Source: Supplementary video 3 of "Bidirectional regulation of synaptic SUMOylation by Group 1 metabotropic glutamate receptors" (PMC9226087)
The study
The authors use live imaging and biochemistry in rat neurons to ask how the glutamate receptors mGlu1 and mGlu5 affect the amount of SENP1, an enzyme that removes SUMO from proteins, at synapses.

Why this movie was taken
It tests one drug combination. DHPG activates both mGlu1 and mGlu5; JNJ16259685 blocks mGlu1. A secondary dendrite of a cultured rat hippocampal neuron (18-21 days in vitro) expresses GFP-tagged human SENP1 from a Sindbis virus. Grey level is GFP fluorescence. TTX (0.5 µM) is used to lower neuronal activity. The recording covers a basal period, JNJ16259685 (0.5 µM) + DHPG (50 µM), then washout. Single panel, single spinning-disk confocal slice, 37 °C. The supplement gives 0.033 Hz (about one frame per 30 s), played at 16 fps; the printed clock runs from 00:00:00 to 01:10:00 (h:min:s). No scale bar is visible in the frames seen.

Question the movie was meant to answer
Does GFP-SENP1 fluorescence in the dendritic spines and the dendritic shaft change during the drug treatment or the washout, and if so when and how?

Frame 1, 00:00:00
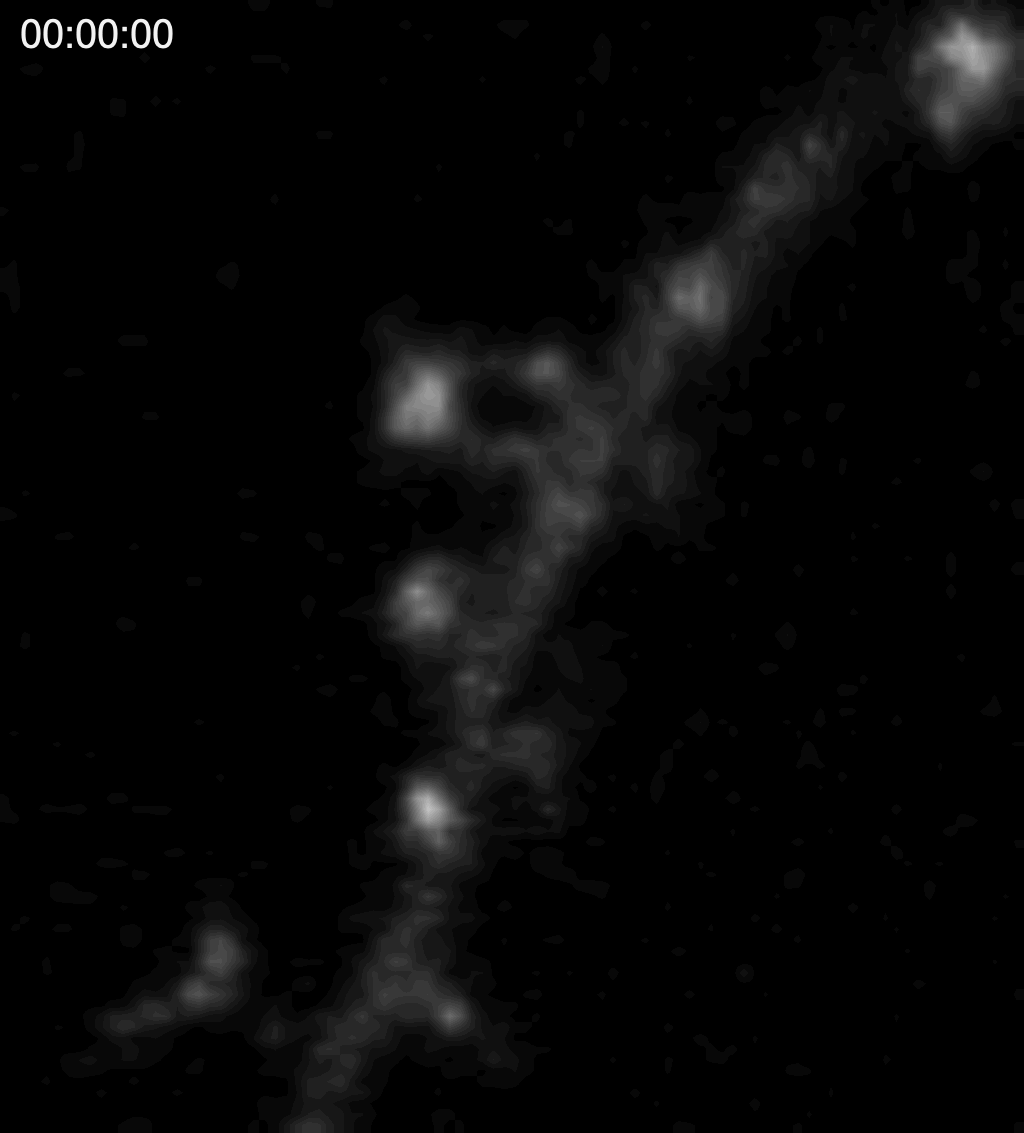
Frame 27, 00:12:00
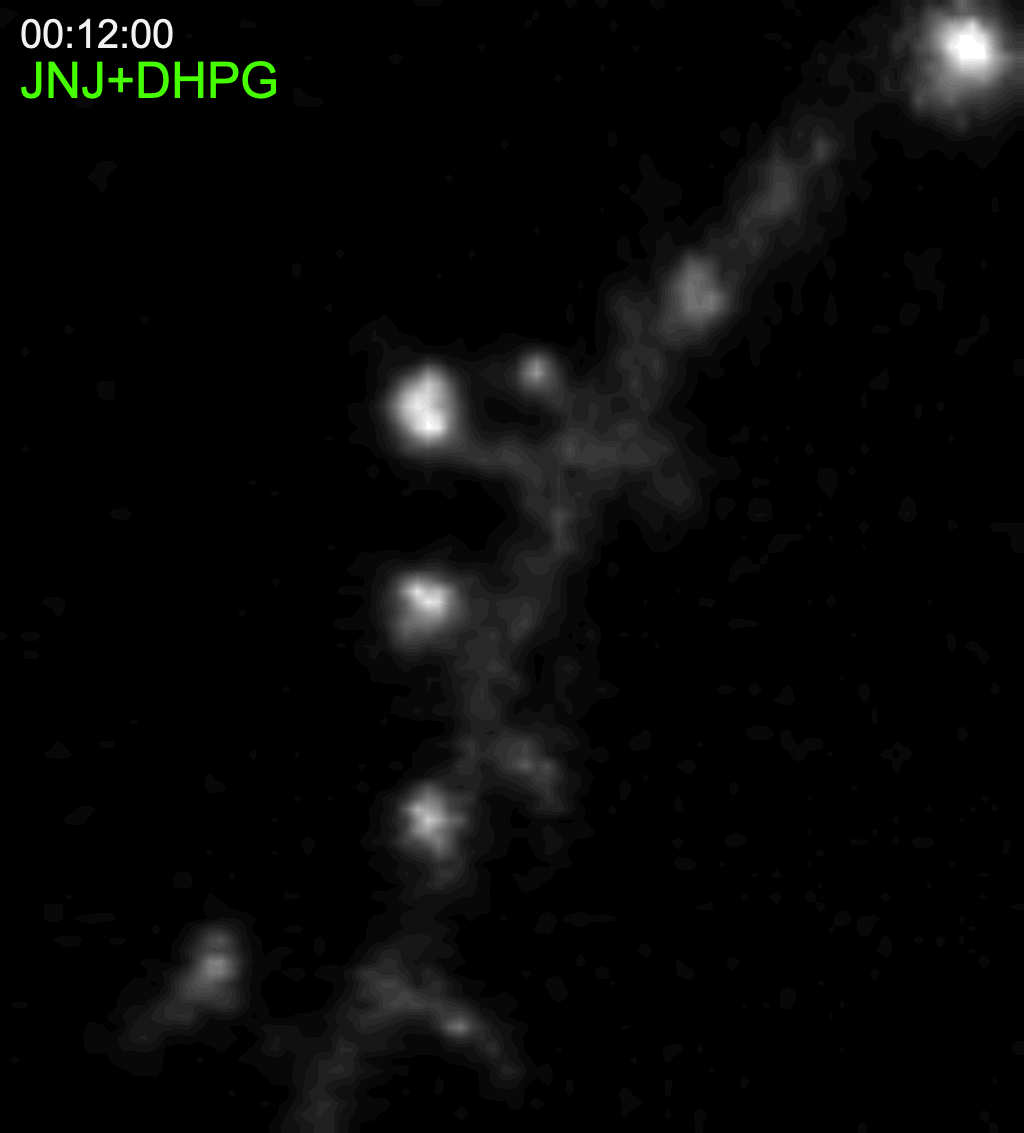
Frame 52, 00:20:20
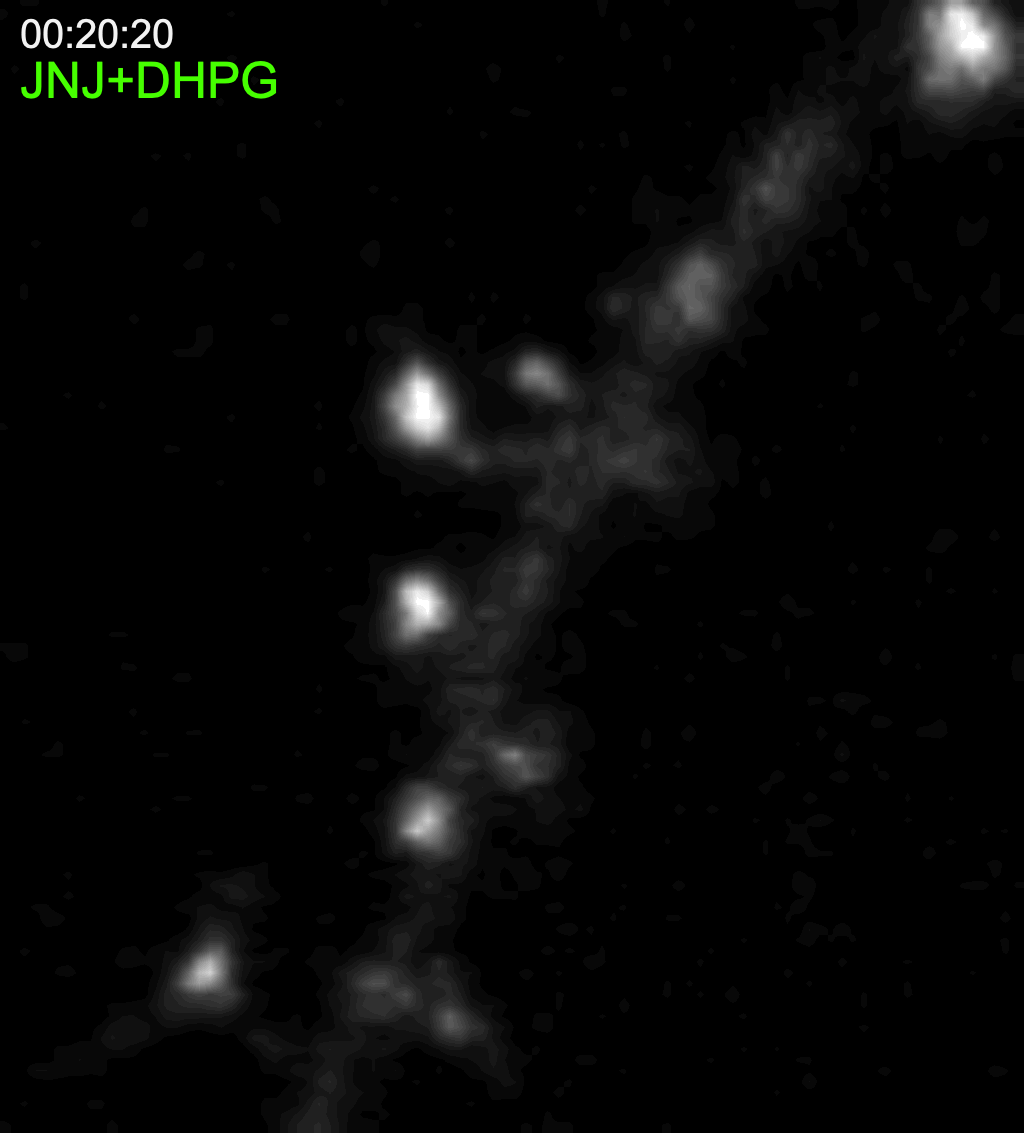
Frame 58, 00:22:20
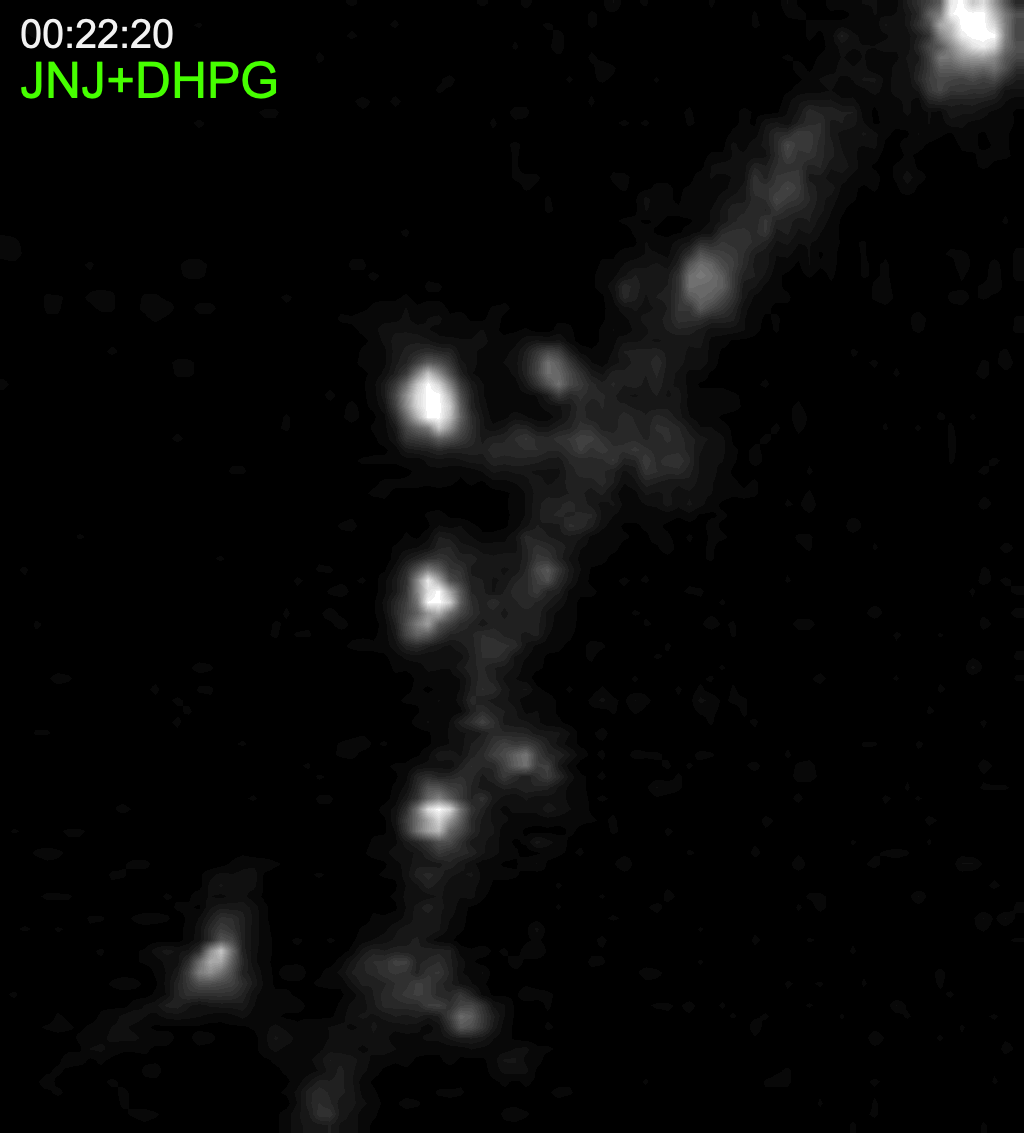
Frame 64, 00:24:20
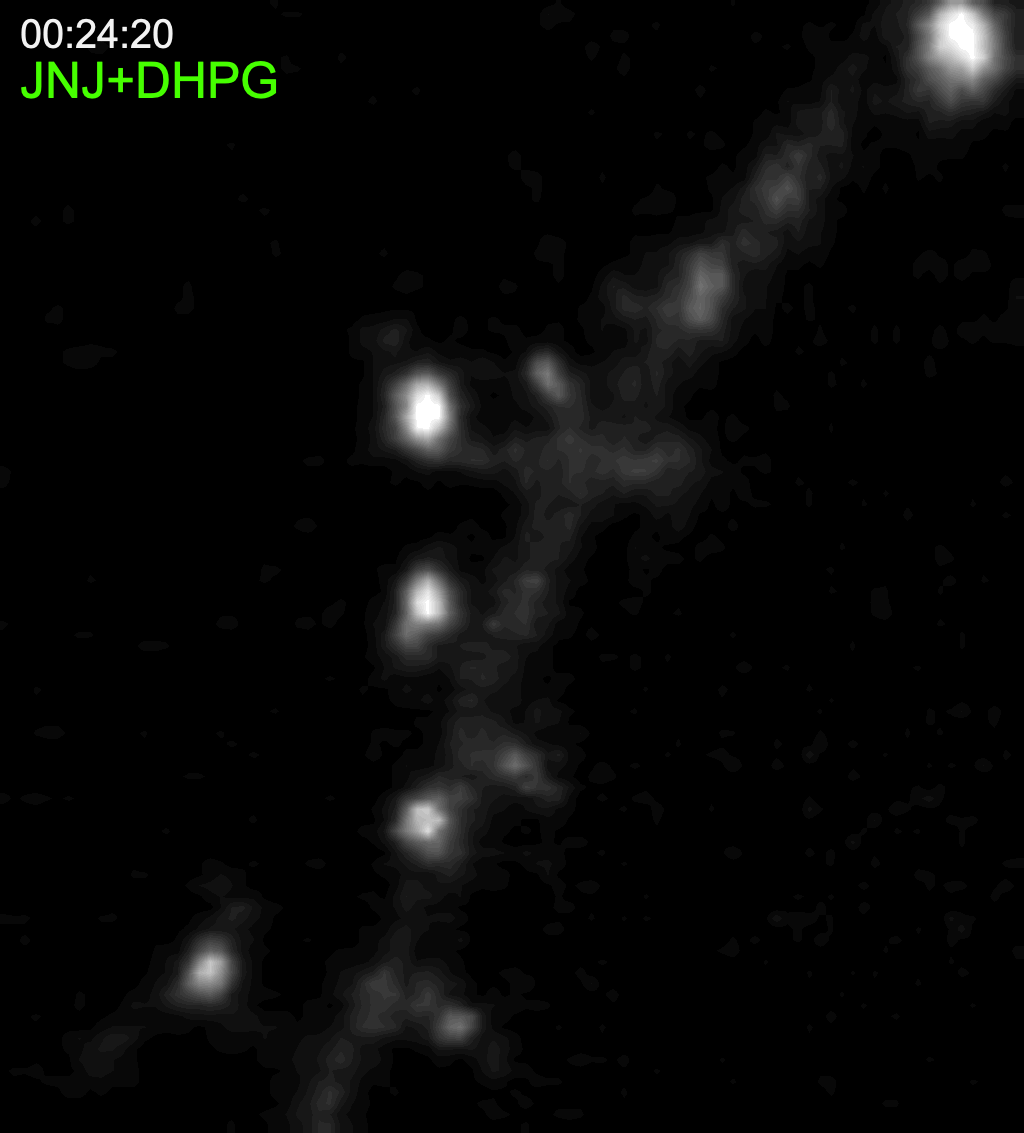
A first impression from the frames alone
GFP-SENP1 shifts toward spine heads before any drug is marked, with no clear step at drug onset. Seen: the two large heads are dim and textured at 00:00:00 and clearly brighter by about 00:02:30-00:08:00, while the nearby shaft dims. The drug label starts at about 10:00 and no separate jump follows it. Known: lowering activity with TTX can trigger slow synaptic adjustment, and SENP1 can be held at postsynaptic sites. Inference: the enzyme may already be moving into spines because of TTX, the change of medium, or the start of illumination, so a baseline-normalised drug effect would include this ramp. Slow focus settling toward the heads is the main alternative.

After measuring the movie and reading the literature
Spine signal climbs before the marked drug addition
In this one dendrite five of seven measured bright bodies gain about a third in brightness in the ten minutes before the drug label; the paper's own averaged curve shows the same early climb, and a single optical slice cannot tell focus change from a real movement of the enzyme.

What cannot be decided comes first: with one optical slice and no volume marker, no measurement here can separate focus, spine size and true movement of SENP1. The cause is untested.

What is seen is solid for this one dendrite. Before the drug label, five of seven measured bodies, including all three named heads, brighten more than 1.25-fold, and the middle shaft falls to 0.87. It is not general: the third head and the shaft bead barely change, and only 7 of 14 automatic spots exceed 1.1 (mean 1.14, range 1.04-1.25). The rise is larger than in equal windows later in the movie, and it remains when the first 1.5 minutes are left out. It does not speed up after the label, but five frames are copies, three just after onset, where Fig 3b dips; so the missing step is weak evidence. Why frames were copied is unknown.

Focus change is my best guess, at about 45%. Early images of three heads and the shaft bead fit blurred late images, width and peak anticorrelate in six of six bodies, and movie 4 shows spines and shaft dropping together at solution exchange. Against it, the isolated head gains most yet hardly sharpens, blur alone leaves 12-19% of signal unexplained in four heads, quick settling cannot explain the later ramp, and the conserved total with a dimming shaft also fits redistribution.

The reader's TTX idea is poorly supported: the TTX control is flat, and the DHPG and JNJ movies have no clear ramp. Nor was this surely 'before any drug': Fig 3a labels these minutes JNJ. A clear ramp occurs in both JNJ+DHPG recordings, so mGlu1 block is a serious rival, about 30%; but JNJ alone gives 9% over 40 minutes in Fig 2 and nothing in Supplementary Fig 5.

The reader's second inference, that a baseline-normalised drug effect would include the ramp, is supported by the published curve. In Fig 3b, read by eye, spines climb about 1.0% per minute before DHPG and 0.6% during it. The plateau of 1.277, and its comparison with DHPG alone, may carry some of that earlier trend; how much is unknown. The endogenous-protein experiments do not depend on this baseline, and movie 4 spots rise further after the exchange dip.

The nearest known paper is the source itself, which plots the ramp. What remains is a caution about its size and cause. A z-stack with a red volume marker, and a JNJ-only baseline in the same session, would decide.

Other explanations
1. JNJ16259685 already present, about 30%. FOR: Fig 3a labels 0-10 min 'JNJ'; Methods preincubate 10 min with TTX plus inhibitor; JNJ alone raises spines with falling shaft in Fig 2; the two clear ramps are both in JNJ+DHPG recordings (2 of 2). AGAINST: in Fig 2 JNJ needs about 40 min for 9%; Supp Fig 5 JNJ alone is flat, 0.988, n=69; 2 of 3 other JNJ-containing panels of movie 4 are flat, although the added kinase blocker could prevent a rise. The missing test is a JNJ-only baseline recorded in the same session.
2. TTX adjustment, about 5%. AGAINST: Supp Fig 1 control flat, 20 spines; by the Methods TTX is used throughout, yet movies 1 and 2 have no clear ramp.
3. Medium, temperature or start of illumination, about 15%: would be expected in all recordings but may vary between coverslips; untested.
4. Local motion or growth of spines, about 5%; untested without a volume marker.

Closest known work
PMC9226087 (source, opened): the nearest. Same dendrite in Fig 3a and the same pre-DHPG ramp in Fig 3b; what is left is only that the ramp is not discussed in the passages read and that its slope is not lower than the slope during DHPG. PMC7693135 (opened, passages): summarises that SENP1 is mobile in rat neurons and that mGlu5 activation slows its exit from spines; no untreated ramp. PMC3543417 and PMC3197663 (found, not opened): other proteins or plain GFP. Searches in checks gave nothing closer. The primary 2019 mGlu5/SENP1 paper was not found by these searches and not read.

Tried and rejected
Global gain or bleaching: field total nearly constant. Lateral drift: 1 px. Hand-picking: automatic spots give a smaller but still positive mean. Quick settling as the whole cause: rejected, the ramp remains after 1.5 min. Pure lateral blur as the whole cause: rejected for heads. TTX: flat control. Movie 4 sharpness index: inconsistent, not used for the claim. First script ran out of memory.

